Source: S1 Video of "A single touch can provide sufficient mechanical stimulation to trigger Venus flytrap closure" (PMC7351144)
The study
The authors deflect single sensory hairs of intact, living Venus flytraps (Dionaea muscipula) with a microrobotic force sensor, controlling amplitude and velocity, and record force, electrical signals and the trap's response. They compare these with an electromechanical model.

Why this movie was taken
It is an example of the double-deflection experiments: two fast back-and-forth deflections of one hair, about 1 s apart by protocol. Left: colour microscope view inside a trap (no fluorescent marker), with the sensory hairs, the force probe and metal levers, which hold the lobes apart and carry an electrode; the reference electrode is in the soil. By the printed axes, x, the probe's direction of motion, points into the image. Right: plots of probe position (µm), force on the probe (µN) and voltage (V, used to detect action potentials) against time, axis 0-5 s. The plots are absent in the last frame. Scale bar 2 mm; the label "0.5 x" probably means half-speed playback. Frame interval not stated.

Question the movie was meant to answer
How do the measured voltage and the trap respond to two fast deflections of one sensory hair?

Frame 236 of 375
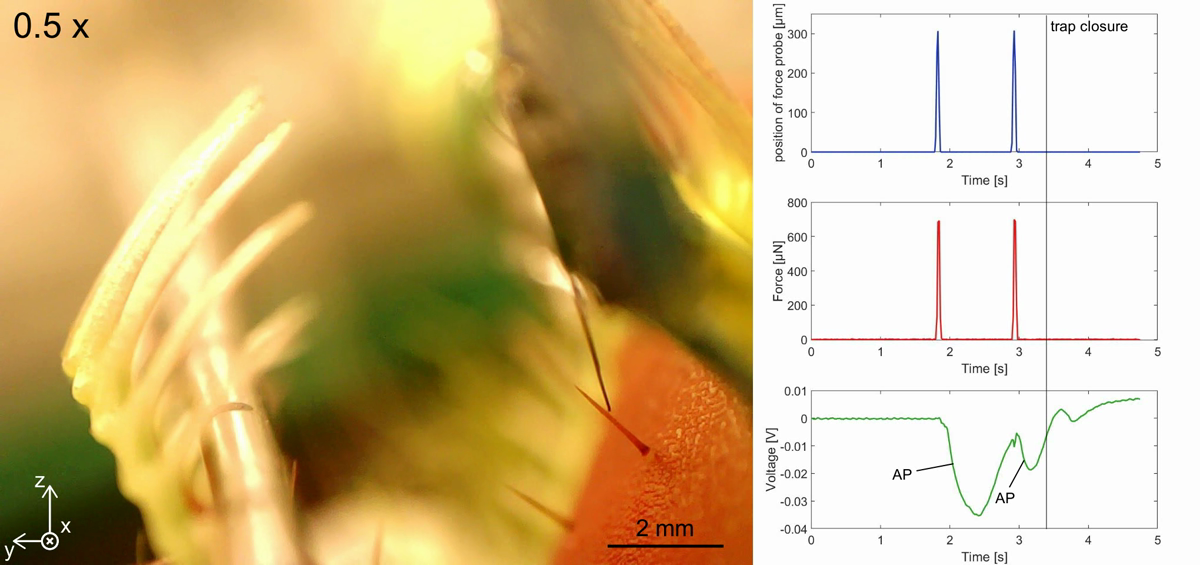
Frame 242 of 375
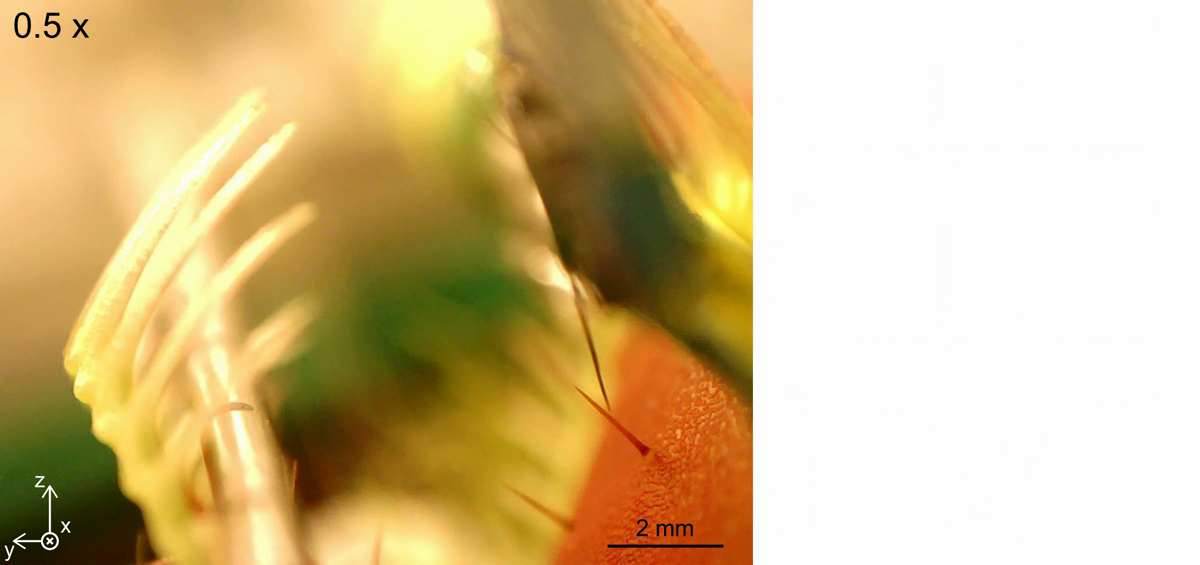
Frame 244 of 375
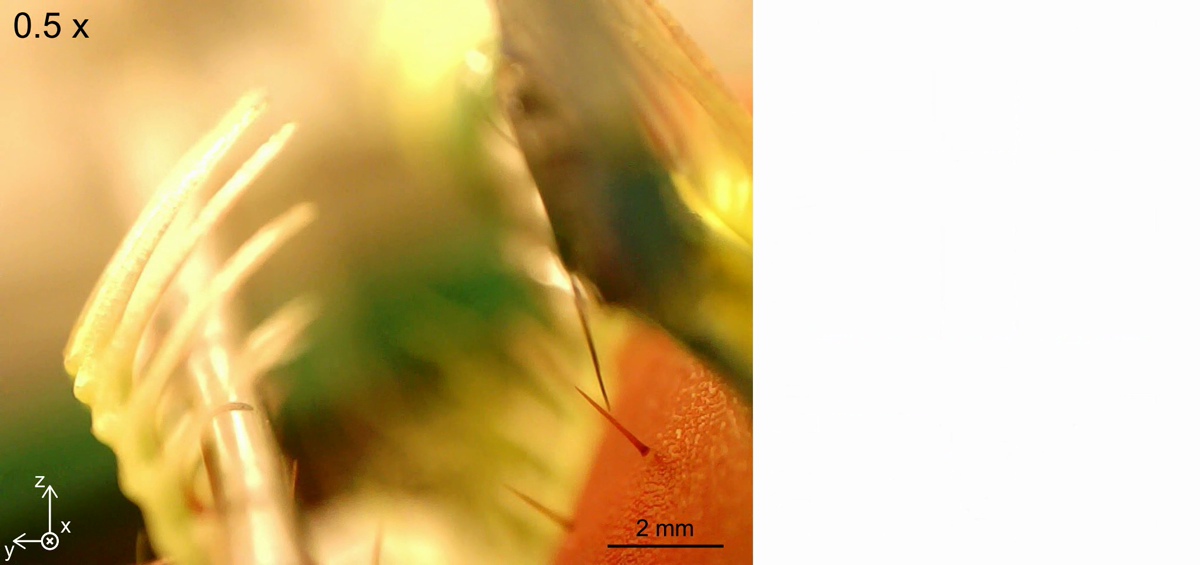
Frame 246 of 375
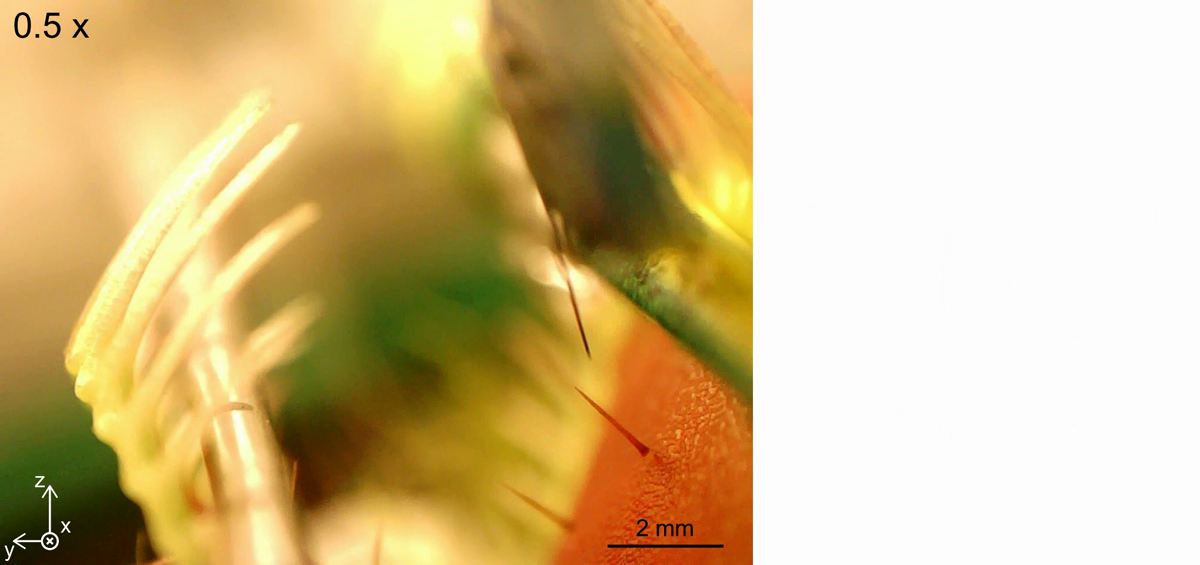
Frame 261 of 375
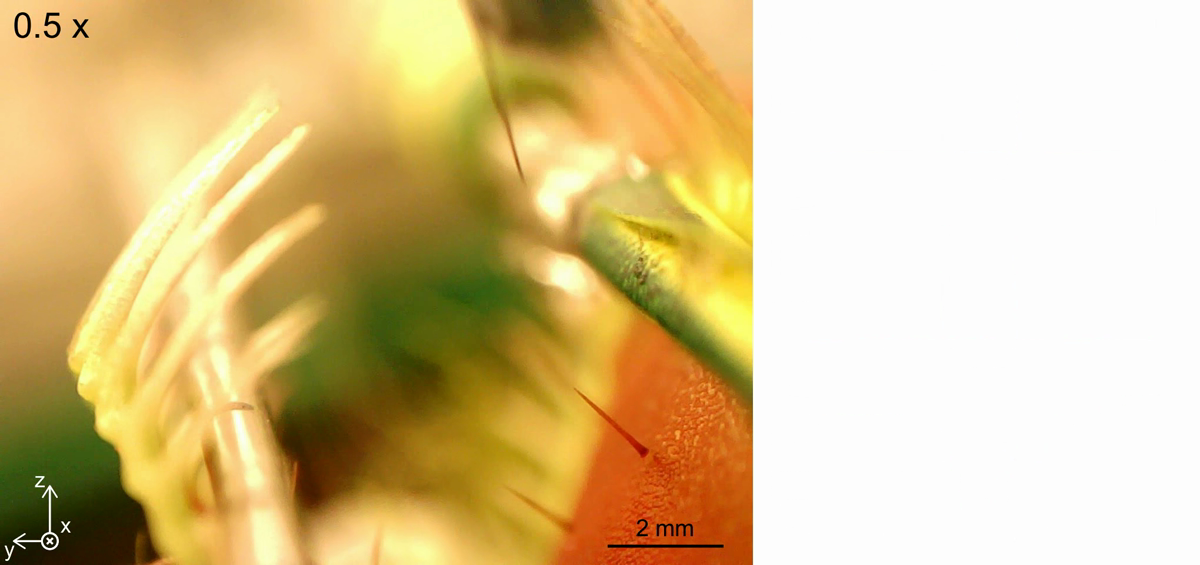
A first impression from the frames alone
The late closing slows roughly as 1/time, like logarithmic creep, not with a single time constant. From the notes: tip speeds fall from about 0.6 mm/s at 4.7 s to 0.5, 0.4, 0.3, 0.2 and 0.15 mm/s at the end. The plot axis gives about 0.025 s per frame, so the movie ends near 8.2 s if that pace holds after the plots vanish. Speed times time since the closure mark (about 3.4 s) then stays near 0.65-0.8 mm. A logarithmic law with that constant gives about 0.31 mm for frames 271-319 and 0.24 mm for frames 319-375; the measured values are 0.3 and 0.24 mm. A single exponential fits poorly, because the apparent time constant lengthens from roughly 1.6 s to over 3 s. The kymograph edge also has a long, smooth tail. Inference: the late phase may reflect a broad range of relaxation times (water moving over several distances, wall yielding, or both) rather than one damping time. The range is short (under one decade), the origin time is assumed, and the lever and projection may shape the curve.

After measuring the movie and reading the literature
Flytrap's late closing slows without one time constant
In two filmed closures of Venus flytraps held open by metal levers, the lobes kept creeping inward for seconds with a slowing that one exponential does not describe, but a one-over-time law from the closure mark fits only one of the two, where the lever moves along with the lobe.

A sprung flytrap does not simply stop. Here metal levers hold the lobes apart, yet the rim and teeth keep curling inward after the snap. The first reader proposed that this motion slows as one over time, like logarithmic creep.

The evidence against that law comes first. In 5 of 5 tracks on the unprobed lobe, speed times time since closure is not constant but falls by 30-39%, and the speed exponent is 1.25-1.44. A log law from the closure mark fits worse than one exponential (11.8 against 5.6 um, tip 2). It works only if the origin is moved about half a second later.

The broader claim holds. In the same 5 of 5 tracks the time constant lengthens, for example from 1.6 to 3.7 s at tip 2, and one exponential predicts held-out frames worse than a power law. Subtracting the lever's small motion does not remove this. The hair on the probed lobe is inconclusive. Image timing is regular to the end and the background is still. A diffusion series with one time does no better than one exponential; two exponentials fit as well as a power law.

S3 Video, the only other timed closure, also has a long tail. Its surface and rim slow close to one over time, with exponents 1.05 and 1.00, but its hair base gives 0.86. Its lever moves about as far as the lobe surface. Once lever motion is subtracted, little surface motion remains and the rim's time constant no longer lengthens; rim relative to surface still does. So S3 repeats the slowing but cannot separate plant from rig. S2 decelerates too but has no clock.

What is seen is a slowing with no single time constant, in two filmed closures. The cause is untested. I infer two or more relaxation processes, perhaps water redistribution plus something slower. Wall yielding, longer water paths and sliding over the lever all remain possible. Free traps, other lever stiffness, altered turgor or the authors' load-cell values would be needed; none was available.

The paper's Fig 5A plots force with a fast rise and slow tail. I found no analysis of it in the passages searched, and the figure for S3 marks data after closure as unused. A slow, poroelastically damped last phase is already described (PMC4902084). What may be new is only the lengthening time constant in lever-held traps, and key earlier papers could not be read. This is a modest refinement, not a demonstrated logarithmic law.

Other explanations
1) Exactly two processes. Fits as well as a power law (tip 2 1.98 vs 1.89 um; better in S3 surface over the longer window, AICc -956 vs -894), but predicts held-out frames less well in 4 of 4 S1 tracks tested, and for tip 3 no better than one exponential (51 vs 50 um). About 40%; overlaps the best explanation.
2) Apparatus: yielding, bending or sliding levers. Strong for S3, where lever and surface move alike. Weak as main cause for S1, where the lever mark moves 2.4 px against 19 (base) and 48 px (tip 2), and subtracting it changes nothing. Sliding of the lobe over the lever remains possible. About 25% overall.
3) Projection of a bending, rotating lobe. Five tracks with different geometry all lengthen and their paths are nearly straight (PC1 >0.999). Not excluded without a second view; about 7%.
4) Playback change or dropped frames. Steady 5-frame cadence; S3 shows its tail with plots still present. About 3%.
5) One exponential or one poroelastic time: poor in 5 of 5 unprobed-lobe tracks in S1, and not excluded for the S1 hair or for S3 rim relative to lever.

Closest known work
PMC4902084 (opened), nearest: after the rapid step the trap closes further 'much slower owing to a poroelastically dampened motion of the hydrated lobes', citing earlier work. Same: slow last phase, water explanation. Different: free traps; passages read give no decay law. Left as new: the measured lengthening of the time constant in lever-held traps.
PMC4123562 (opened): closing kinetics under altered gravity; cites Volkov's phases; no late-tail law in passages read.
PMC9478607 (opened): reviews elastic, two-layer water-flow and prestress models; no decay law in passages read.
PMC13210226 (opened): closing speed and shape; passages returned do not treat the tail.
PMC9353449 (opened): reopening; no match for relaxation terms.
PMC7029884 (listing only): broad time scales in cell and tissue mechanics.
Forterre 2005 and Volkov 2008 did not come up and were not read, so a published fit there cannot be excluded.

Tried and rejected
Log law from the closure mark in S1: rejected, 5 of 5 tracks. One exponential: rejected in those 5 tracks, not for the probed-lobe hair. One-time diffusion series: no gain, 4 of 4 tracks. Skipped frame at 301, camera drift: rejected. S3 as lever-independent evidence: withdrawn. Hair push as cause of S3 drift: unlikely, 0.04 px before closure; at the hair slip (about frame 451) the hair base jumps about 0.5 px but the surface does not. S1 lever track: small, lower match (0.92 at frame 236), time constants meaningless. Tooth tip 1: poorer match, not fitted. Exponent depends on origin: tip 2 1.44 to 1.02 for shifts of -0.3 to +0.5 s. AICc overstates certainty because residuals are autocorrelated.

